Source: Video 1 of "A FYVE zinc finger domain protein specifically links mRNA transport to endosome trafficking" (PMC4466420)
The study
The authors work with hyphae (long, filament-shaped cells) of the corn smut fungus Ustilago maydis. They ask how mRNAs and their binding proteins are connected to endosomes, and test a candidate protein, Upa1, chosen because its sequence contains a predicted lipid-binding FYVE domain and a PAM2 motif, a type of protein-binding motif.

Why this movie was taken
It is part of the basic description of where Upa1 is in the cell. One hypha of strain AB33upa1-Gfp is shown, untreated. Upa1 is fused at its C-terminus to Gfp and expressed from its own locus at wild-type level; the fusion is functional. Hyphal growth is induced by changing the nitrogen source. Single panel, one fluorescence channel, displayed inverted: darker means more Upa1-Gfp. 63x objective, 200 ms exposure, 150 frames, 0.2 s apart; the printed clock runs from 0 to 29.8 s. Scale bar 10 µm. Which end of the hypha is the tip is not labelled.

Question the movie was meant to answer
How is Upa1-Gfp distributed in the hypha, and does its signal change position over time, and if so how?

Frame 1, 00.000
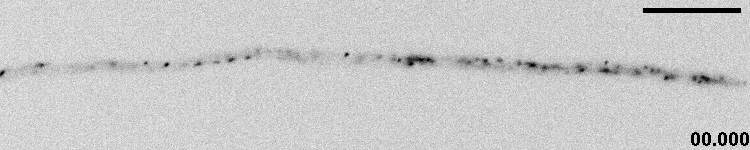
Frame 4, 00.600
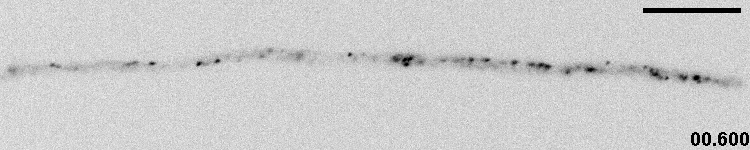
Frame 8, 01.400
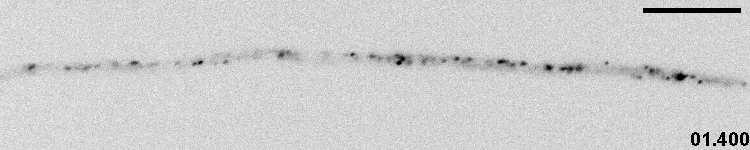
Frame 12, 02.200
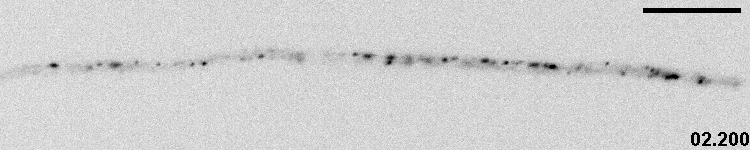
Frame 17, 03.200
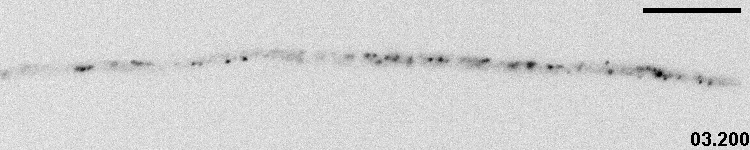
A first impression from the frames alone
Two or three edge puncta keep almost the same place for 30 s while traffic passes: a second, long-lived Upa1 population?. Seen: a small spot on one edge about 5 µm from the end of view is found at nearly the same place from the first to the last close-up. A second spot about 10 µm from the end, on the opposite edge, also recurs throughout. A fainter one, nearly across from the first, is clear from about 14 s and probably present from about 5 s. Across the hypha, spots on the two edges lie about 0.8 µm apart, which suggests the periphery. Their offsets seem to change by only a few tenths of a µm over the movie, not all in one direction. Notes treated fixed puncta mainly as controls against drift, but holds this long differ from the roughly 1 s pauses of carriers. The focus reported as held from 23.0 to 29.8 s might be one of these. Inference: endosomes tethered at the cortex, Upa1 at a cortical or other organelle contact, or non-specific autofluorescence.

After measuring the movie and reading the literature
Two Upa1 spots stay put amid traffic
In one fungal filament, two of the Upa1-labelled spots stay within a few tenths of a micrometre of the same place for 30 seconds while others run past; the paper's own kymograph shows them as vertical lines that its text does not mention, and what they are was not tested.

The tests that would identify these spots (Rab5a, Rab7 or membrane markers on the same spots, and an untagged hypha) cannot be run on the files. What follows is position and time only, from one wild-type hypha.

Upa1-Gfp marks endosomes that run along the hypha. The first reader noticed edge spots that seem not to run. For two of them this is right. Separate edge kymographs show two continuous vertical lines, 5 and 10 µm from the right end of view and on opposite sides of the midline, while carriers pass. Along a confined path neither behaves like any of 830 other positions on the hypha, or 710 in the crowded half alone. Serial replacement, drift and camera pattern are therefore rejected. The third spot is solid only from about 13 s. The automatic linker alone would have credited the two spots with 18 s and 14 + 13 s, because crossing carriers break its tracks.

Is this a second population? I first took them for the extreme of ordinary stops; the dwell test contradicted that. Holds of 2-6 s predict 0.38 holds over 12 s, and five occurred at four sites. So this hypha has a longer-lived class. It does not generalise: three other motile movies (PAM2 mutant, RING deletion, Rab5a-Gfp) show no excess over 12 s, and none has a whole-movie spot as strong. The dwell part of the idea is supported in 1 of 4 movies; the cortical part is not shown, as the spots lie only 0.2-0.3 µm off the midline.

What they are remains inference. A parked endosome fits best: the brightness is carrier-like, and Figure 5B shows one fixed Upa1 spot with a matching Rrm4-Rfp line. Against this, spot A dims more than bright carriers, and autofluorescence could appear in both colours. A static late endosome is the main rival, since static FM4-64-positive Did2 spots and static Rab7 compartments are reported in these hyphae.

The source paper already plots the lines: Figure 4A is the kymograph of this movie. Its text describes only movement, but its Methods define static signals and Figure 5G counts a few percent for Rab5a-Gfp. Its Upa1 co-localisation counts cover mobile signals only. What remains is a static count, with markers, for wild-type Upa1-Gfp: a small gap, and one hypha does not fill it.

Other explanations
1. Static late endosome or vacuole-associated membrane carrying Upa1 (0.18). For: static Rab7, Prc1 and Did2 compartments in these hyphae; a dwell class distinct from carriers. Against: paper says no vacuole staining by Upa1-Gfp.
2. Distinct cortical or contact-site Upa1 pool (0.10). For: dwell excess, 4 sites. Against: small lateral offsets, excess in 1 of 4 motile movies, no marker.
3. Autofluorescence (0.11). For: no untagged strain; fixed for 30 s; it could appear in both colours of Figure 5B too; A dims more than bright carriers. Against: brightness like Gfp carriers; G300 and E607 appear or vanish mid-movie, though A and B do not.
4. Serial replacement by carriers (0.02): against, 0 of 830 and 0 of 710 control positions reach A or B.
5. Drift, focus or camera pattern (0.01): against, off-hypha fixed maximum 1.35, independent wobble.

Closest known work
Nearest: PMC4466420 (source, opened): plots these very lines, defines and counts a static class for Rab5a-Gfp and Rrm4-Gfp. Left as new: only a measured dwell excess for Upa1-Gfp in one hypha, 4 sites. PMC5415202 (opened at passages): Did2-Gfp shuttles and also sits in static FM4-64-positive spots read as late endosomes or vacuoles; Rab7 mostly static; different proteins. PMC4148197 (opened at passages): early endosomes usually pause before rebinding dynein and mature into late endosomes; no 30 s parked Upa1. PMC9249222 (opened at passages): static Rrm4 in mutants with Upa1 still motile. PMC4895713 (abstract only): other organelles.

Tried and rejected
My earlier reading, 'the extreme of many shorter stops', is withdrawn: the dwell test went against it. Fixed-box peak tracking failed at box edges for B and C and missed H496 by position; replaced by a confined best path with controls. The linker broke A and B when carriers crossed and gave false fixed tracks in Video 14 from the scale bar; remeasured with the bar masked. Video 11 relative thresholds pick up cytoplasmic texture and were not used. Dual-colour Videos 12 and 13 could not be opened (limit of 5 used); their published kymographs were viewed instead. Searches for tethered or eisosome-like Upa1 found nothing closer.

